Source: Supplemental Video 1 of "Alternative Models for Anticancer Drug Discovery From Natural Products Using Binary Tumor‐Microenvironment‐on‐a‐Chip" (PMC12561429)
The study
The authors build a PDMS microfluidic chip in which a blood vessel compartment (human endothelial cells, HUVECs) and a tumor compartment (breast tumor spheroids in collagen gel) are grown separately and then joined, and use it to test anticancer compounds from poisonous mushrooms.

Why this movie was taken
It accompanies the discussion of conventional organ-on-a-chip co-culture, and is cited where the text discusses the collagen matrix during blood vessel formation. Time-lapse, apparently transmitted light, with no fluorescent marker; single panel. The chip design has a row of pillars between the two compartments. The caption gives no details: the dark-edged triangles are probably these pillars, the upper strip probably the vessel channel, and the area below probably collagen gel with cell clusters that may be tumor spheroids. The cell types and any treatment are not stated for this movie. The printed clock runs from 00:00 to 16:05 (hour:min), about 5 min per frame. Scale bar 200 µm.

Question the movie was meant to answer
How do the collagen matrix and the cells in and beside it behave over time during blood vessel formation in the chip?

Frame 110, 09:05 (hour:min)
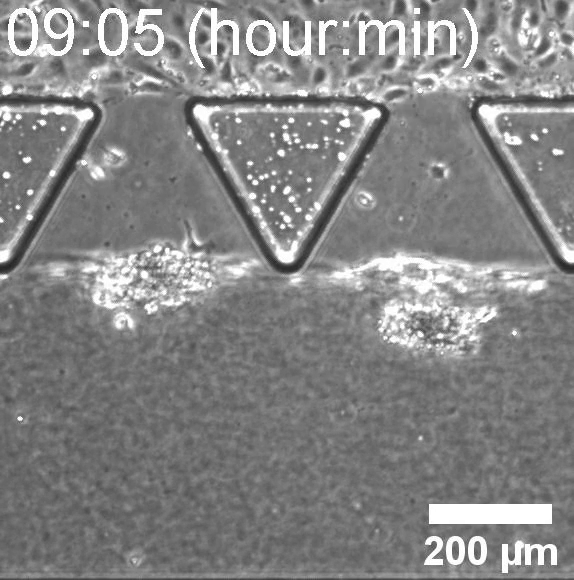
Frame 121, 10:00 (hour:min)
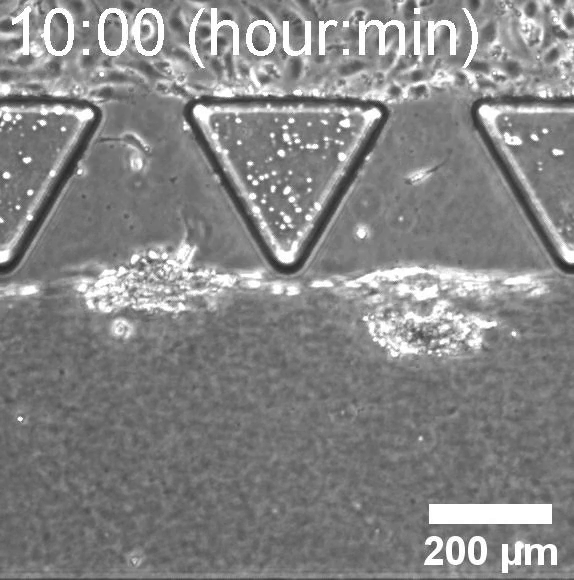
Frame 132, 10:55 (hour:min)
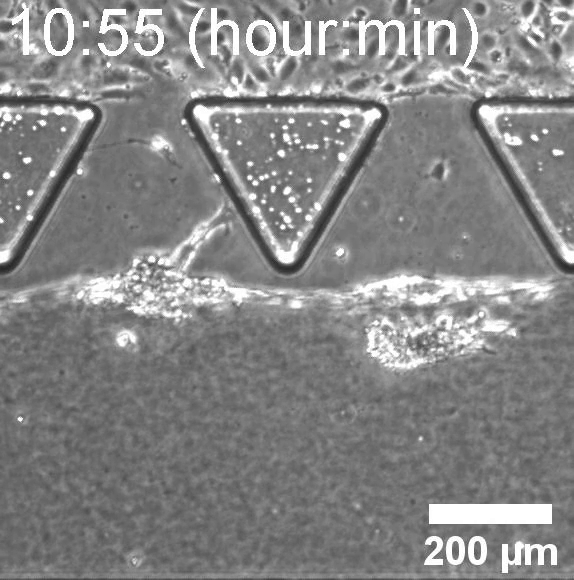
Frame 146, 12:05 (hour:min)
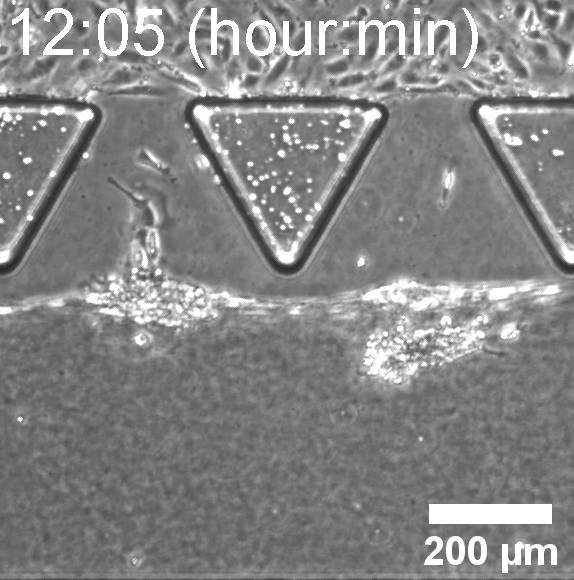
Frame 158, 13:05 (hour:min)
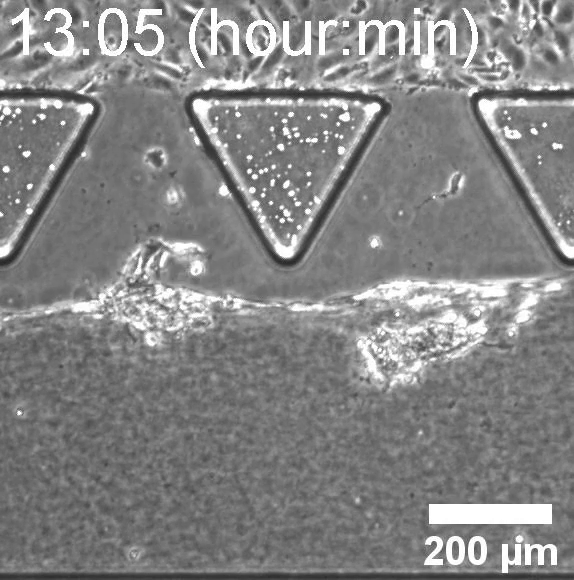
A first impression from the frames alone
Only the mass that merged with a cluster sends multicellular strands into the cleared space. Seen: from about 08:45 to the end, the merged mass repeatedly builds strands roughly 100–150 µm long. In the other gap, the band faces a similar cleared space but sends out no comparable strand. The notes treat the strands as a general attempt to refill the space and do not discuss this asymmetry. Inference: the strand cells may come from the cluster, or contact between channel cells and cluster cells may trigger outgrowth. There is only one gap of each kind, so chance or local geometry could explain it.

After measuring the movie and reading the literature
Only one of two cell clusters sends strands
As a shrinking gel pulls away between posts, one of two cell clusters, the one lying near the gel's free edge, reaches into the emptied space with strands of several cells, while the other, lying deeper under a band of cells, sends none there.

First, the limits: there is one gap of each kind, no label, no cluster-free gap and no other movie, so the cause of what follows cannot be tested here.

The movie shows collagen retreating from a cell-lined channel, carrying a band of cells in each of two gaps toward a compact cluster. The reader's observation holds: the merged mass on the left sends multicellular strands into the emptied space, and the band on the right does not. The left cell body exceeds the gel front by more than 50 µm in 87% of 90 frames, or 76-80% after allowing for the mass's own hump; the right does so in 0 of 90. 'Repeatedly' is too strong. There are two separable outgrowths, a fine one at frames 106-117 and a thick one from 120 to the end that swings and reshapes. Earlier, both gaps held thin tethers.

On cause, the reader proposed cluster cells or a trigger by contact. Three observations favour the first. Strands rise only over the granular mass and not over the thin flank beside it, although that film is a weak control for the thicker right band. Both clusters had already protruded into the gel before joining their bands. The right cluster was bridged to its band from about frame 107 and sent no strand in about 7 hours, whereas the left needed about 4 hours from bridging. But full merging on the right came only about an hour before the end, so a slow effect of full merging survives.

What differs measurably is depth. Just before the strands begin, the cluster core lies 38-67 µm below the free edge on the left and 118-143 µm on the right. An earlier automated attempt failed on the left, and the spread of granules separates the two gaps less cleanly. My inference is that a motile cluster grows out where it lies near bare surface. Depth, cover and merging change together in these two gaps, so they cannot be separated.

The paper uses the movie only to show collagen shrinkage; none of its figures, the supplement text or the passages read mentions strands. The clusters are about 120 µm wide against 330 µm in its spheroids, so their identity is open. Spheroid cells leaving collagen for a channel are already described in PMC7281339, and dispersal beside endothelium in PMC4742198. What is left as new is a single side-by-side contrast: real, modest and unexplained.

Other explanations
1. Contact or full merging with channel cells triggers outgrowth, about 17%. For: only the early-merged mass makes strands, hours later. Against: 2 of 2 clusters protrude before contact; about 7 h of bridging on the right gives none. Full merging on the right is too late to test it.
2. Channel cells carried in the left mass make the strands, about 15%. For: the band fused with the mass; tips resemble single spread cells in the space. Against: left flank and right band make none. Needs a label.
3. Chance or local geometry, about 11%. For: 1 versus 1; tips touch the pillar at 128-134 and 156 and near stray cells at 140-144 and 172-178. Against: both gaps have pillars and stray cells.
4. Passive tethers of the retracting gel, under 2%: fits frames 44-66; late strands begin after the space is clear.
5. Drift, focus or splice artefact, under 1%: both gaps are in the same frames.

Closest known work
Nearest opened: PMC7281339 (passages): pancreatic spheroid cells leave collagen for the medium channel, more with stellate cells; collective migration occurs. Same: outgrowth across a gel edge. Differs: days, stellate cells, no retracting gel, no near/deep comparison.
PMC4742198 (passages): aggregates beside a HUVEC channel; HUVECs induce A549 dispersal, T24 disperses spontaneously. Same: induced and intrinsic outgrowth both known. Differs: dispersal inside gel.
PMC7677310 (passages): breast spheroids and HUVEC vessel; sprouts averaging about 196-274 µm in fibrin, none in collagen alone.
PMC11323005 (passages): spheroid forces detach collagen from chip walls.
PMC12442610, PMC11078555: not opened, abstracts in a check (active wetting; escape and contractility).
Left as new: only the side-by-side difference in one movie, strands from the shallow merged cluster and none from the deeper one.

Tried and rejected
- Drift, focus, splices: rejected.
- Missed strands on the right: 0 of 90 frames by measurement, none at higher zoom; early tethers in both gaps.
- 'Right cluster never touched its band': rejected, bridging from about frame 107.
- Many separate strands: rejected, 2 separable outgrowths.
- First core-depth measure failed on the left; replaced by a check.

